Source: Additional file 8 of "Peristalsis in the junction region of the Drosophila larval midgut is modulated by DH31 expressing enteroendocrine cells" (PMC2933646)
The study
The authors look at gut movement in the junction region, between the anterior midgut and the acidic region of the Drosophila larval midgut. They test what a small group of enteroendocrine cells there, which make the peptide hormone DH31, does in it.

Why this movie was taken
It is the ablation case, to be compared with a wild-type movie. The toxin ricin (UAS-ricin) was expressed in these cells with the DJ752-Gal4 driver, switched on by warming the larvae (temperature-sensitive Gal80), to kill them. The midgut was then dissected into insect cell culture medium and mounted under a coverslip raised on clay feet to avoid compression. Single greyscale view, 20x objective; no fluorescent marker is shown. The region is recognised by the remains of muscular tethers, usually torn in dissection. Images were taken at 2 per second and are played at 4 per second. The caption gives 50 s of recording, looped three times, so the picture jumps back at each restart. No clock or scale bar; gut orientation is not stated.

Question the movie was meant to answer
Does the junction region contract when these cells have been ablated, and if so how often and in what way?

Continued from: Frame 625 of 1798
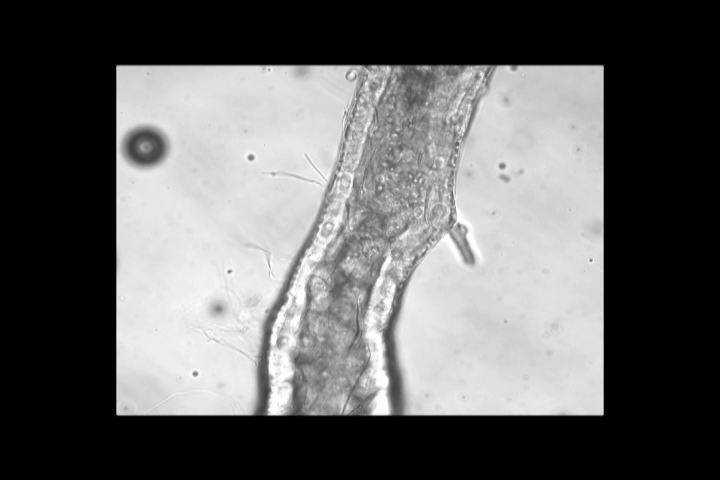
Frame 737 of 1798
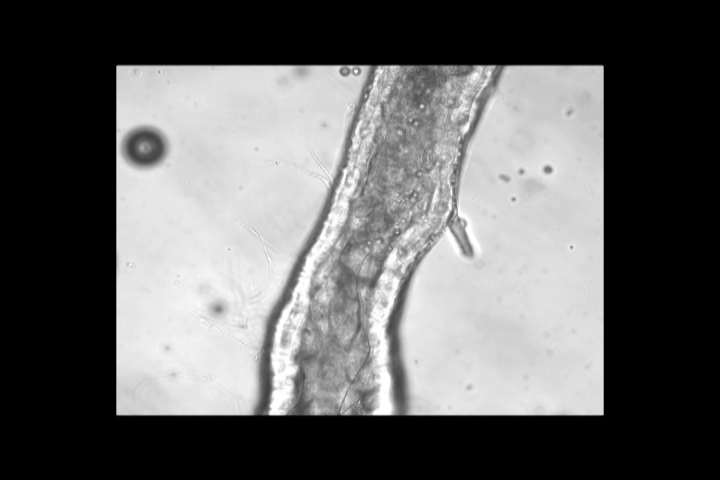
The junction muscle still forms no ring of constriction over roughly 9 s, which repeats the stretch covered at frame 119. The tube sways again toward the fibre side and back about twice, by several percent of its width, with both flanks and the contents moving together. Loose particles and paired vesicles beside the gut swing much farther, every 4–5 s or less. The bubble and the out-of-focus particle sway too, by about 2% of the tube's width and roughly in time with the gut. The wall may therefore be carried by a moving coverslip as much as by the fluid; either way it is not squeezing.

Under the sway, the tethered bulge creeps lengthwise toward the denser contents, with at most slight narrowing. Round epithelial profiles fade while the fine luminal line sharpens and lengthens, suggesting slow roll or refocusing. That line, forked at its far end, could be a trachea on the gut surface instead of peritrophic matrix.

The lack of contraction remains consistent with lost DH31 drive, without new independent evidence.

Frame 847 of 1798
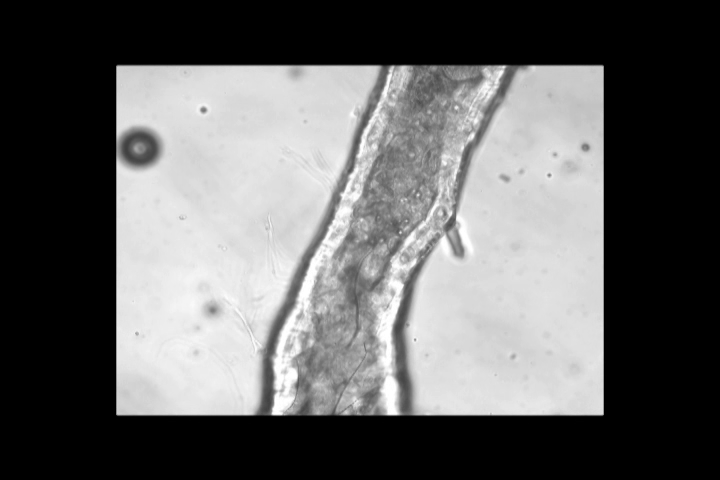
The junction muscle again makes no ring of constriction over roughly 9 s, a repeat of the stretch around frames 167–229. The end with the denser contents edges toward the tethered side by about 5–6% of the tube's width while the stump attachment hardly follows sideways, so the tube bends gradually. Any narrowing there is only slight. The pale pocket in the luminal folds thins, part of the fine forked line fades, and round epithelial profiles sharpen beside the stump, consistent with slow rolling rather than mixing.

Particles beside the gut still swing out and back about every 4–5 s, without an answering squeeze. The bubble and out-of-focus particles creep together the opposite way, by 4–5% of the tube's width, while a sharp, apparently stuck particle stays put. They may sit on the coverslip, sliding on its clay feet. A slide this small would turn the tube by only a few degrees, and it cannot drag the medium, which travels many times farther than the glass. Rocking that squeezes the fluid, or gut contracting elsewhere and pushing both fluid and glass, therefore remain the candidates. The junction's silence still fits lost DH31 drive.

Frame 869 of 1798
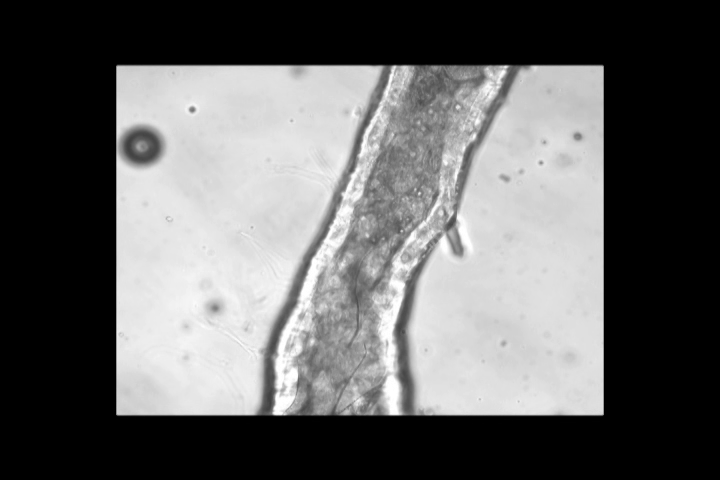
The junction muscle forms no ring of constriction in the roughly 2 s since the last note, a repeat of the early part of the stretch covered at frame 335. The whole visible segment edges toward the tethered side by only 1–2% of the tube's width, both flanks together, with the stump moving least. The segment therefore shifts without squeezing and hardly bends, and the round epithelial profile beside the stump fades, as continued slow rolling or refocusing would produce.

Particles on both flanks first run lengthwise toward the denser end, then across toward the fibre side with a partial lengthwise return, so the flow follows a curved path rather than a straight to-and-fro. Because the gut edges against the net cross-flow, drag does not readily explain its shift. The bubble and out-of-focus particle now creep the same way as the gut, by about 2%, opposite to the creep noted at frame 847. The gut may thus be riding with a moving coverslip, although a pull from gut outside the view remains possible. The missing contraction is still consistent with lost DH31 drive.

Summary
Visceral muscle around the larval midgut narrows or shortens the epithelial tube to mix and move food. It can contract without central nervous input, and peptides such as DH31 can modulate it. Here the DH31-producing cells were targeted with ricin, and the junction stayed open without a ring of constriction or propelled contents throughout the 50 s recording.

What it did was mostly passive or slow. For about 38 s the tube swayed slightly, bent and rolled, while its tethered bulge flattened and the stump turned end-on. It then shifted toward its tethered side by more than a third of its width in about 2 s, crept, advanced again at about 43 s, slowed over about 3 s and held until the end. Both flanks and the contents moved together, so this was displacement, probably by slippage, untwisting or a pull from elsewhere. Meanwhile the medium surged to and fro from the first seconds, about every 4–5 s, without an answering squeeze. Later passes repeat the recording.

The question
In this preparation the junction did not visibly contract: I saw no clear contraction in about 50 s. Near the tether the outer width showed no quick narrowing beyond about 3%; frames 487–529 show the largest movement, with both flanks travelling together. In the companion wild-type movie, constrictions are plain: the wall narrows by about a tenth or more, and the tube jerks by roughly half its width and springs back within about 2 s, six times in 50 s as its caption states. The Dh31-mutant movie also shows slow rolling rather than such jerks. A contraction rate below about one per 50 s, or weak slow tone, cannot be excluded here.

The movies therefore answer fairly clearly, for this window, that the wild-type contractions are missing, but only partly test the role of DH31 cells. This is one gut, with no marker of cell loss and no check that the muscle can still respond. Attribution needs more guts and DH31 rescue. In intact larvae, silencing Dh31 with the same driver stops the gut from holding back pathogenic bacteria at this region (PMC11584180), which independently supports local control by these cells.

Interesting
1. The medium surges on both flanks about every 4–5 s (frames 9–467). The bubble and out-of-focus particle, probably on the coverslip, swing by 2–3% of the tube's width with it, lengthwise against the flow, while a stuck particle stays still; the mutant movie shows little such flow. Gut elsewhere may keep a rhythm that the junction does not join, or the coverslip may rock and pump the fluid. Confidence in the surges is high, in a gut origin low. Test: image the whole gut with muscle GCaMP, and repeat with fixed gut and a clamped coverslip.

2. The junction straightens, rolls and shifts one way without full recoil (frames 335–603), and each of its two quick advances directly follows a jump of the bubble's plane. This favours slippage or release of twist, though a pull from gut elsewhere, or slow longitudinal tone that survives without DH31 cells, remains possible. Confidence in the movement is high, in active tone low. Test: track surface beads and muscle calcium, with and without calcium-free medium, then add DH31 to check responsiveness.

3. Fine, partly forked dark lines cross the gut (frames 221 and 869). They could be tracheae on its surface, so the junction may have its own oxygen supply, or folds of peritrophic matrix. Confidence in either is low to moderate. Test: combine a tracheal reporter with a chitin-binding probe and optical sections.

